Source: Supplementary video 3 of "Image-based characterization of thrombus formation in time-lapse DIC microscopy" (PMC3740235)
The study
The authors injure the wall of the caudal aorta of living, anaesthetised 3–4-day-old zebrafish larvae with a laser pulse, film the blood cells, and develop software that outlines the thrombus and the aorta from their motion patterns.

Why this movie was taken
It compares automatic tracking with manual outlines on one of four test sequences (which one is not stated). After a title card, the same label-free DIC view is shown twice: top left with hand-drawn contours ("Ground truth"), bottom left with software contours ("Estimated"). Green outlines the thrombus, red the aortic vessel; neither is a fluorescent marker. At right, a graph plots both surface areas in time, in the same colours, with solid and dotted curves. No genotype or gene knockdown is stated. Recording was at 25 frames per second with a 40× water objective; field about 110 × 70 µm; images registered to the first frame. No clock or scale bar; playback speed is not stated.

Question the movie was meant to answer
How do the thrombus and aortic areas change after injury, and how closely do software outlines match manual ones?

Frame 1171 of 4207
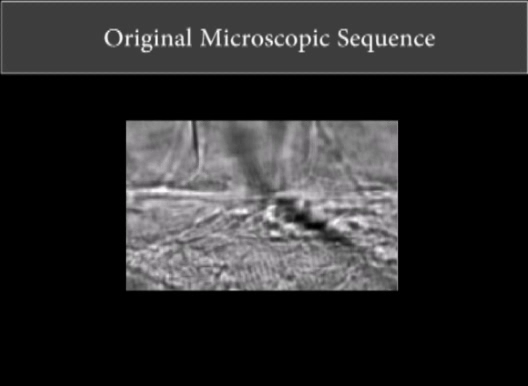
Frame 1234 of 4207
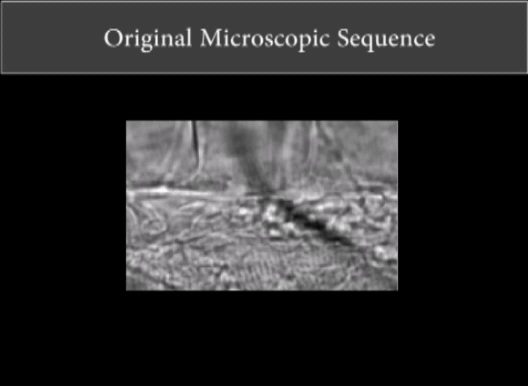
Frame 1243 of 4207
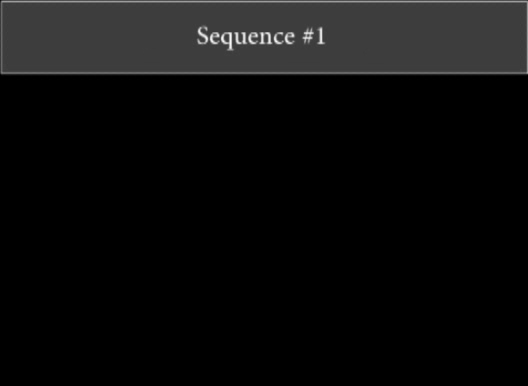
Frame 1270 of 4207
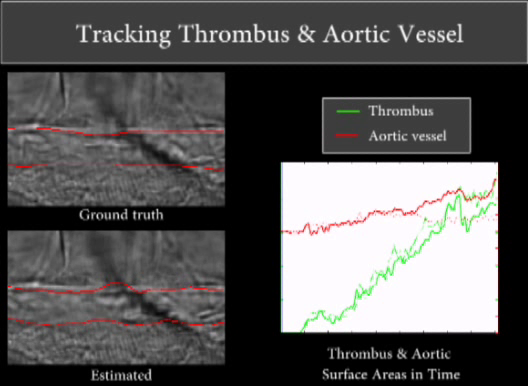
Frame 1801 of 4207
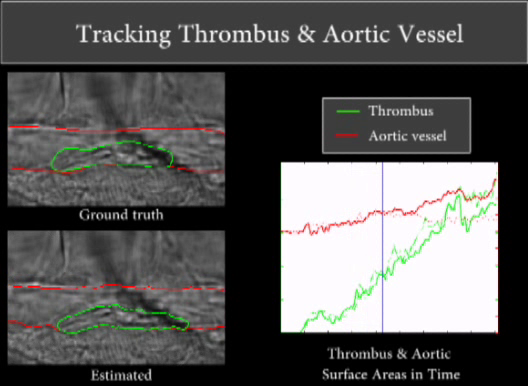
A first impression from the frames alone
A branch stops flowing while the injured aorta still carries blood. Pale gaps move through the dark column early, then none pass after 665-713 in the raw pass and 1833-1873 in the replay, while cells in the aorta still change. The clot crest is rising near the branch's lower end at that time. Inference: a non-occlusive clot may cut off a branch by covering its mouth or lowering its pressure, so harm could reach neighbouring tissue before the main artery closes. Aortic and thrombus areas do not capture this.

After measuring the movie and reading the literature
Side vessels stop before the clotting aorta closes
In one filmed zebrafish larva, visible cell traffic in two small side vessels beside the injured aorta ended about three seconds apart, while the clot outline still left room in the aorta and cells there kept changing position; the cause is untested and it did not recur in two other sequences.

Tests this claim needs but cannot have here: proof that the vessels join the aorta, their flow direction, pressure, and an uninjured larva. One available comparison went against the causal reading: side vessels in Sequences 2 and 3 did not stop (0 of 2), though the Sequence 2 clot looks at least as tall relative to its vessel.

A clot in a main artery could starve tissue before closing that artery, if small branches lose supply first. The first reader saw a side vessel stop while the injured aorta still carried cells. The pixels confirm the loss of visible traffic, in one larva, and show it in 2 of 2 readable side vessels.

The first is a dark packed column in which pale gaps pass. Its variation stays at 8-14 grey levels until 24 s, then falls to the level of still tissue for the remaining 21 s. Gap-bearing frames go from 12, 8, 8 and 6 per six seconds to none. Raw and replay panels, which show different frames, agree within about two seconds. The second, sparse vessel, about 40 um away and not reported by the first reader, shows its last cell at 27.5 s.

In the upstream aorta, successive frames stay uncorrelated and blurred along the vessel at 24-28 s, as before. To-and-fro motion cannot be excluded. The hand-drawn clot was then about 6 um below the wall under the first vessel and, at the second stop, 9-10 um below the wall near the second; its greatest height was about three quarters of the wall spacing.

These distances weaken, but do not exclude, the idea that the clot capped a mouth. Reduced driving pressure is my leading inference at only about one third. Against it: the farther vessel kept carrying cells some three seconds longer, aortic blur did not change at the stop, and Sequence 2 did not repeat it. A gap-free moving column would also look almost still, so even zero velocity in the first vessel is inferred, and the sparse vessel could carry clear plasma.

The paper treats collateral vessels only as a nuisance for outlines and plots clot and aortic areas (Figs 13-16). The nearest opened paper, PMC10721208, already notes that a local clot can redistribute flow. What remains new is the timing in this one larva. A full-rate line scan along both vessels with labelled endothelium and red cells, and an uninjured control, would decide the cause.

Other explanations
1) Clot covers or narrows branch 1's mouth (first reader), ~25%. For: its lower end lies over the tallest clot region and it stops first. Against: ~6 um gap to the hand-drawn crest, and branch 2 stops with a 9-10 um gap; contact out of the focal plane is not excluded.
2) Changed red-cell distribution without stasis (gap-free moving column in branch 1, cell-free plasma in branch 2), ~17%. For: gap-free moving column is almost indistinguishable from the stopped one; gaps become rarer and the column darkens beforehand (median 88 to 84.5, control flat). Against: must persist for 18-21 s without one exception in both vessels.
3) Fall in heart output or blood pressure from tricaine and injury, ~15%. For: both vessels affected; aortic blur lessens late. Against: no change in upstream aorta at 24-28 s. No uninjured control.
4) Independent jamming in each vessel by red cells or fragments, ~7%. For: branch 1 is packed; the stops are not simultaneous. Against: no fragment seen.
5) Artefact, ~1%. Against: three panels agree, aorta in the same frames changes, tissue controls flat.

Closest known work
Nearest opened: PMC10721208 (keyword passages), a zebrafish trunk flow model that states clot formation in a local vessel can redistribute flow around it, citing a microstroke study not opened here. Same: redistribution by a local clot. Differs: no aortic clot experiment. PMC5747476 (opened, passages): pressure feedback when red cells nearly block fine trunk vessels. Same: coupled trunk vessels. Differs: no clot in the passages seen. PMC3388482 (opened, passages): laser thrombosis assay with attachment, occlusion and dissolution times; no side-branch readout in the passages seen. PMC7826895 and PMC8795216: abstracts only. What is left as new: the timing, in one larva, of loss of visible traffic in two side vessels before the outlined clot fills the aorta. No search result described this, but the searches cover openly licensed titles and abstracts only.

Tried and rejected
Branch flow direction: 0.32 s sampling is too coarse and replay panels do not match the raw pass frame for frame, so artery versus vein is unresolved. Dark streak crossing the aorta as a continuation of branch 1: branch 1's signal did not spread along it; identity unknown. The same zero-lag maps also show no trace of branch 1's gaps inside the aorta, so the junction itself was not demonstrated. Late 'cells' in branch 2 (after 37 s): edge drift. Estimated-panel events at 34-36 s: the green contour crossing the path. Sequence 2 end blocks in a check included blank frames; repeated without them. Clot height ratios above 1 in Sequence 2 are unreliable in absolute terms.

